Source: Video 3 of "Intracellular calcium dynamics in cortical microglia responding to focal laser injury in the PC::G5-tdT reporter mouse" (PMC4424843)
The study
The authors use live two-photon imaging through a cranial window in anaesthetised adult mice to follow microglial calcium and process movement, at rest and after a small laser injury, with or without LPS-induced peripheral inflammation or drugs.

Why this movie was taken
It is cited among the basic examples of focal laser injury, apparently in a mouse without LPS. Aif1(Iba1)-IRES-Cre; PC::G5-tdT mice express tdTomato (constitutive cell marker, apparently red) and GCaMP5G (calcium indicator, apparently green, brighter when calcium rises) in microglia of superficial cortex. Single panel, two channels apparently overlaid. The paper says the injury site appears as a bright autofluorescent sphere 10-15 µm across. Standard sessions lasted 20 min at 8 s per frame; no clock or scale bar is visible in the two frames supplied, and this file's exact timing is not stated.

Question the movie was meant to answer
Does the calcium signal in microglia change after a focal laser injury, and if so, when and in which cells or cell parts?

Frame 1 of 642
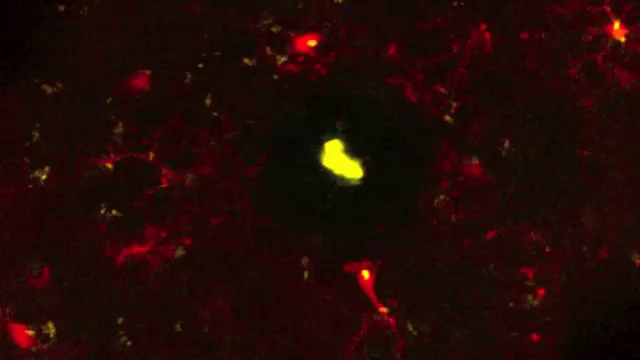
Microglia, the brain's resident immune cells, tile the superficial cortex here, each with a small soma and branched processes that in healthy tissue constantly sample their surroundings. tdTomato marks the cells whatever their state, while GCaMP5G brightens when cytosolic calcium rises. In other work, damaged cells release ATP, which draws microglial processes toward a wound through P2Y12 receptors; related purinergic signalling can release calcium from internal stores. The experiment asks whether, when and where calcium rises during this response.

The laser injury has already been made: its compact autofluorescent core is intense in both channels, so that brightness does not report calcium. Around it lies a zone almost empty of tdTomato, bordered by somata and fragments of processes, so the microglia have not yet enclosed the wound. That gap probably combines destroyed or bleached processes with territory not yet invaded, and a single frame cannot separate these. The elongated cell next to the wound and the more distant branched cells are mostly tdTomato-dominated, with no obvious widespread GCaMP5G rise. Small two-channel spots within somata and scattered through the tissue are probably autofluorescent lysosomal material such as lipofuscin, although raised calcium in the intracellular spots cannot be excluded without later frames.

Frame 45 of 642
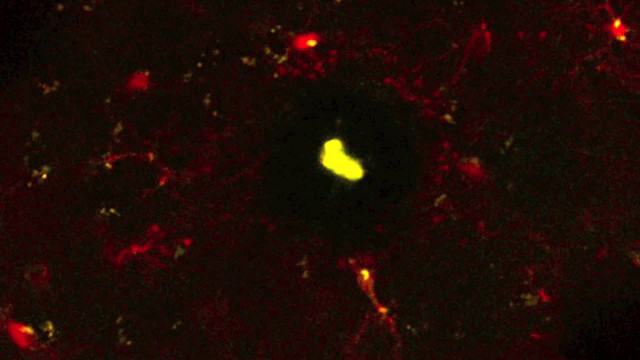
Microglia around the wound are starting to direct their processes toward it, while their somata stay in place. On the side of the lesion beyond the elongated cell, one isolated process tip advances steadily toward the injury, and the processes at the wound margin resolve into rounded, bead-like ends. Bulbous tips are typical of processes following an ATP gradient in other laser-injury studies, so P2Y12-guided extension is the probable driver. The tdTomato-poor zone remains open: on its most advanced flanks the front has crossed less than a tenth of the distance to the core.

The elongated cell next to the wound fires a brief calcium transient. Around frame 41 the GCaMP5G signal in its soma and stalk roughly doubles while tdTomato stays level, which rules out dimming or focal drift as the cause, and it is already weakening at frame 45. Earlier, around frame 11, a branched cell at the edge of the field, far from the wound, shows a similar brief rise in its soma and nearby branches. Such transients can be purinergic, but the far cell's could equally be spontaneous. Most other cells show no comparable change, and the persistent, stationary two-channel spots favour autofluorescence over calcium.

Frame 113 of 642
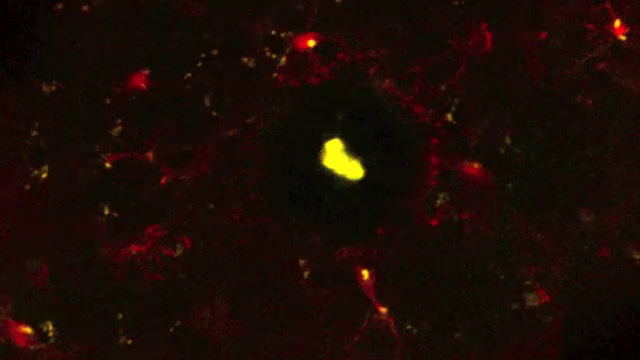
Microglia on the flank beside the small soma nearest the wound are gathering their process tips into a front. Scattered bulbous endings there line up as a beaded tdTomato arc, while that soma stays in place and becomes more sharply elongated toward the injury. The ordering of the tips goes together with inward movement: by the end this front has crossed about a fifth of the original gap to the core. The elongated cell also contributes, because the band of process ends capping its wound-facing side separates from the soma and moves a similar share of the way in. Advance beside the bright-spotted soma is smaller, and on the sparsely supplied side opposite the nearest soma it is slight. This fits tips converging on a shared chemoattractant, probably ATP or ADP, through P2Y12, with the number of nearby processes perhaps setting how soon each side forms a front.

The elongated cell's calcium transient ends early in the interval: its stalk is tdTomato-dominated again within a few scans. No other soma shows a clear GCaMP5G rise, and the aligning tips show none either, so this advance proceeds without a detectable sustained calcium elevation.

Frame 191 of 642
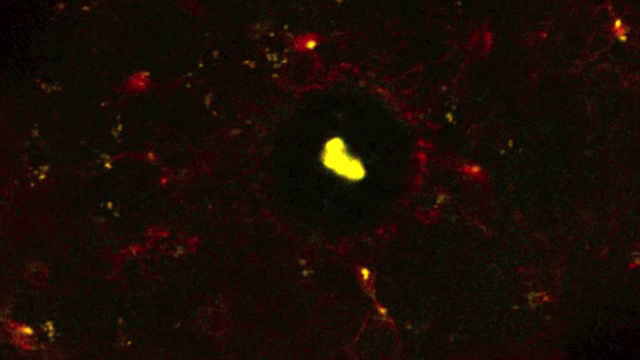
The microglia are now closing in on the wound from several sides, with their processes advancing while their somata stay in place. On the flank beside the small nearest soma, the beaded arc of tips moves steadily inward as a unit, and has now covered about a third of the original gap. Process ends between this flank and the elongated cell join it, and those near the bright-spotted soma on another side condense into a band, so the front now curves around much of the lesion. The remaining side has only faint tdTomato at its edge, perhaps because fewer processes lie there in this plane. Tips from different cells converging together fit a shared, diffusible cue such as ATP acting through P2Y12, with actin-driven extension probably supplying the movement.

The advancing tips beside the nearest soma remain tdTomato-dominated, but calcium is active elsewhere. Around frame 149 the elongated cell repeats its brief transient, with GCaMP5G rising through soma and stalk while tdTomato stays level. From about frame 127 to 159, a wound-facing branch of the far cell at the field edge also brightens in GCaMP5G, outlasting the transients seen in somata. The two events overlap in time but lie in separate cells, and neither visibly changes the pace of the front.

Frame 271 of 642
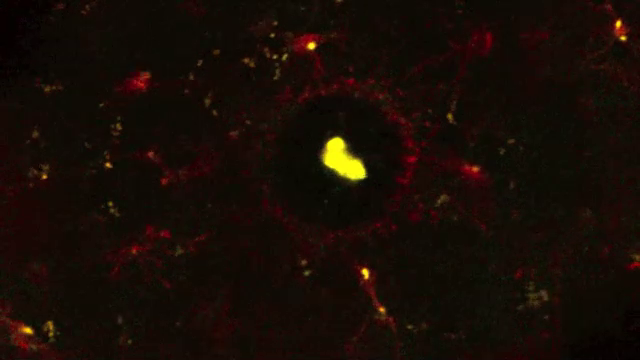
Microglial processes are now joining into a nearly continuous ring around the wound and tightening it together, while the somata hold position. The arc beside the small nearest soma keeps its beaded tips as it moves past the halfway point to the core. Beside the bright-spotted soma, loosely scattered endings compact into a sharper curved band, with a process from that cell running toward it. Tips also edge inward on the elongated cell's side, and even the sparse side now carries a faint front, so that side is recruited too, though weakly.

The tdTomato-poor zone shrinks gradually yet stays round. That fits tips from several cells following a roughly radial cue, probably ATP or ADP through P2Y12, and building a barrier between damaged and healthy tissue. None visibly reaches the core.

Calcium activity stays brief and scattered. The elongated cell's soma and stalk brighten weakly in GCaMP5G around frame 220, and the far edge cell's soma around 255. The front beside the nearest soma stays tdTomato-dominated. The stretch between it and the bright-spotted soma gains a weak mixed signal so slowly that low-level calcium, autofluorescent material and tdTomato dimming cannot be told apart. Ring formation therefore proceeds without a clear lasting calcium rise in the tips.

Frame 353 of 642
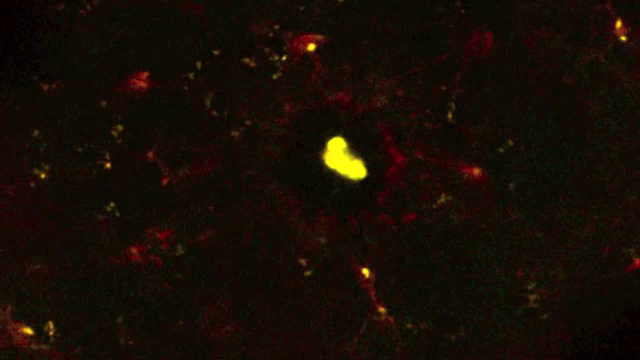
The microglial ring keeps contracting around the wound, and its tips begin to pack into a more continuous barrier. On the flank beside the small nearest soma, separate beaded endings merge into a thick, irregular tdTomato strand that has now covered about three-quarters of the original gap to the core. A process from that soma becomes traceable almost to the strand, suggesting this cell supplies part of it. Crowding is expected as tips converge on a smaller circumference; whether they touch or merely overlap cannot be resolved.

The front also moves inward beside the bright-spotted soma and the elongated cell, but it is patchier there and has covered only a little over half the gap; the sparse side has covered less. Differences in local process supply or in the attractant gradient could explain this uneven closure, as could thin processes leaving the focal plane. The somata still hold position, so the cells extend their arms rather than migrate.

The strongest calcium event so far comes from the far edge cell: around frame 316 its soma and main branches brighten together in GCaMP5G while tdTomato stays level, then recover within a few scans. A patch among its branches brightens briefly near 349. The thickened strand stays tdTomato-dominated, so this calcium activity occurs far from the tips doing the enclosing.

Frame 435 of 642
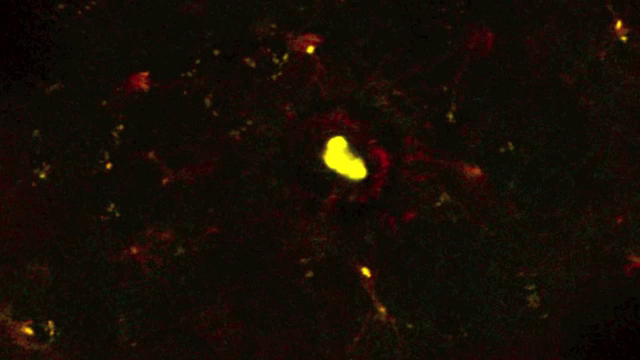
Microglial processes are now wrapping closely around the wound core, turning the converging front into a tighter barrier. The thick tdTomato strand beside the small nearest soma moves inward and bends from an irregular line into a smooth crescent hugging the core. Late in the interval, the front on the bright-spotted soma's side also draws in as a looser cap. Coverage on the opposite flank stays faint, and some tips toward the elongated cell lag outside the crescent, so closure remains uneven. The curvature suggests the tips are now following the core's border, probably still through P2Y12 and actin-driven extension; contact cannot be resolved.

Midway, the bright-spotted cell produces a calcium transient. GCaMP5G rises first in its wound-directed process, around frame 388, and in the soma about one scan later; it has largely faded before frame 403. tdTomato changes little by comparison and no other soma brightens with it, so this is a genuine single-cell event. The order suggests that the signal began in the process and spread to the soma, although one scan separates them. The crescent itself shows no comparable rise, so its advance does not appear to require a sustained, detectable calcium elevation at the tips.

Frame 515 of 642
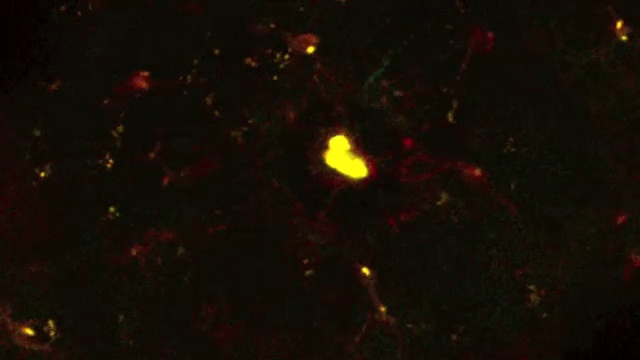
Microglial processes have now reached the wound core, to within what this image can resolve, completing the inward phase of the response. The crescent beside the small nearest soma closes on the core over roughly the first half of the interval, and the looser fronts on the other sides follow. Progress then slows, leaving a thin tdTomato rim pressed against the core, as expected when tips run out of space or meet a barrier. In other studies such a rim shields healthy tissue and precedes debris clearance; engulfment is not visible here.

Behind the front, thin strands link the small nearest soma toward the rim across tissue now poor in tdTomato. The tips probably carried much of the process volume inward, leaving slender stalks while the somata stayed put.

As the wound is sealed, separate cells signal in turn. Around frame 481 a branched process on the side opposite the nearest soma brightens strongly in GCaMP5G and recovers within about two scans. Near frame 500 the nearest soma itself has a brief rise, with a weaker one in its wound-directed strands. At the very end a GCaMP5G thread appears beyond the wound; its tdTomato does not rise with it, which favours calcium over a focal change. The core's glare could hide signals in the rim.

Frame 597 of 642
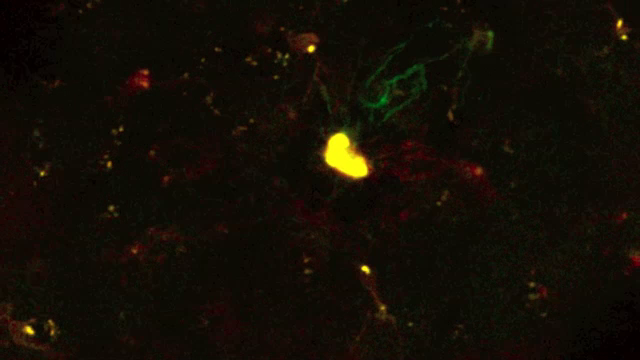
One microglial arbor now shows repeated, strong calcium responses after the front has reached the wound. The GCaMP5G thread beyond the core persists, and a fainter continuation arches from it to a more distant soma, between the bright-spotted and small nearest somata, so the thread is probably one of that cell's processes. That soma brightens around frame 525, shortly after the thread, and again around 577, recovering each time.

Two compact GCaMP5G spots and short segments between the core and the nearest soma light up next, around 579–591. The distant soma then starts a third, larger rise near 589. At about 593 a looping network of branches beside the thread brightens within one scan, as does the process joining it to that soma. In this event the soma leads the network slightly, unlike the first, in which the thread led the soma. Neither tdTomato in the soma nor that in the branches rises with it, so calcium is the likely cause.

Receptor-driven store release, perhaps purinergic, is a plausible source: the authors report that the P2 blocker PPADS cut transients in responding microglia by over 75% (PMC5713335). The trigger is not visible here. Most other cells stay tdTomato-dominated. The response is too late to have driven convergence, and may relate to contact or debris handling, which is a guess.

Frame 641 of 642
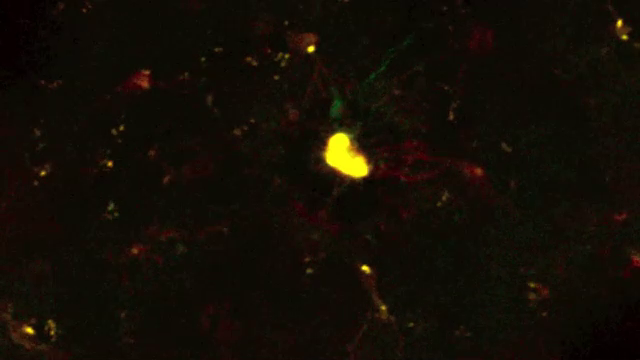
The late calcium response proves transient and uneven within the microglial arbor. The more distant soma returns to tdTomato-dominated first, by about frame 605, then the GCaMP5G signal in the looping branches fades progressively until about 630. The soma stays visible in tdTomato, which favours falling calcium over loss of focus; pumps returning calcium to stores or out of the cell probably drive the recovery. The straight thread, which arches toward the same soma, loses only a little of its GCaMP5G signal by the end. It is therefore probably a branch of that cell holding its calcium separately, although overlap with another cell remains possible.

As the network fades, a small swelling between the core and the bright-spotted soma gains GCaMP5G signal in separate pulses, near frames 620, 632 and 641, without a matching tdTomato rise. It may be a bulbous process ending: a mixed-signal segment lay slightly farther back along that cell's process just before, though movement of one structure is unproven.

The thin rim and the tdTomato-dominated strands from the small nearest soma barely change, so the wound remains enclosed. The calcium activity at this stage is local: one swelling turns on while a neighbouring arbor turns off, and neither visibly alters the barrier.

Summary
Microglia sense injury with fine processes and, in other studies, follow ATP or ADP released by damaged tissue through P2Y12, using actin to extend. Here they enclosed a laser wound by sending processes inward while the visible somata stayed in place. Times are frame numbers. The scan rhythm implies about 150 scans, which matches a standard 20-minute session; if so, one scan is about 8 s and closure took about 16 minutes. At frame 1 a tdTomato-poor zone surrounded the autofluorescent core. On the nearest soma's side the front crossed about a tenth of the gap by 45, a fifth by 113, a third by 191, half by 271 and three-quarters by 353. A crescent hugged the core by 435 and a thin rim reached it, within image resolution, by 515. Other flanks lagged, most of all the side opposite the nearest soma. Throughout, individual cells fired brief calcium transients. After closure, one arbor responded repeatedly between 515 and 630, leaving a thread bright; a small swelling near the core was also bright at the end. Neither debris engulfment nor ATP release was visible.

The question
GCaMP5G signal does change after injury, in many cells but locally, briefly and out of step. With tdTomato essentially level, transients of one to three scans appear in the elongated cell next to the wound (about 41 and 149, weakly 220), a far cell at the field edge (11, 255, 316), the bright-spotted cell (388–393, process before soma), a branched process opposite the nearest soma (481) and the nearest soma (500). A branch of the edge cell stays bright longer, from about 127 to 159. The largest response follows closure: a thread from 515, then a distant soma at 525, 577 and 589–600, with a looping network from 593 to about 630. The tips that build the barrier show no comparable rise. Calcium is therefore active during convergence, but nothing here ties it to the movement of the tips. In the authors' later account, most injury-evoked transients lie in processes, and only 4% of resting cells fire in 20 minutes without LPS (PMC5713335); the activity here looks more frequent, but this field has no pre-injury baseline. tdTomato loses much of its signal, the core grows by about a fifth, and its glare hides the rim, so weak signals at the tips could be missed.

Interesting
First, one arbor shows separate behaviours. Its thread leads the soma in the first response and stays bright, whereas later the soma slightly leads the network, which fades. Partly independent calcium in branches of one cell is my favoured reading, because the thread arches toward that soma; overlapping cells could mimic it. Faster volumetric imaging with sparse labelling would test this.

Second, microglia contribute unequally. The nearest soma's flank builds the thickest, fastest front yet shows only one clear transient in its soma, while the elongated cell fires repeatedly. I am confident of the asymmetry in the front, but not of its cause: position, P2Y12 level or identity, since Iba1 also marks brain macrophages. Multicolour labelling with P2Y12 and CD206 staining could separate these.

Third, the far edge cell fires as readily as cells at the wound, so not every transient need be a wound response; it could be spontaneous activity. Recording the same cells before and after injury, with timed P2Y6 or P2Y12 blockade and a debris-uptake reporter, would separate background firing from injury signals and test whether the late arbor response reflects debris handling.

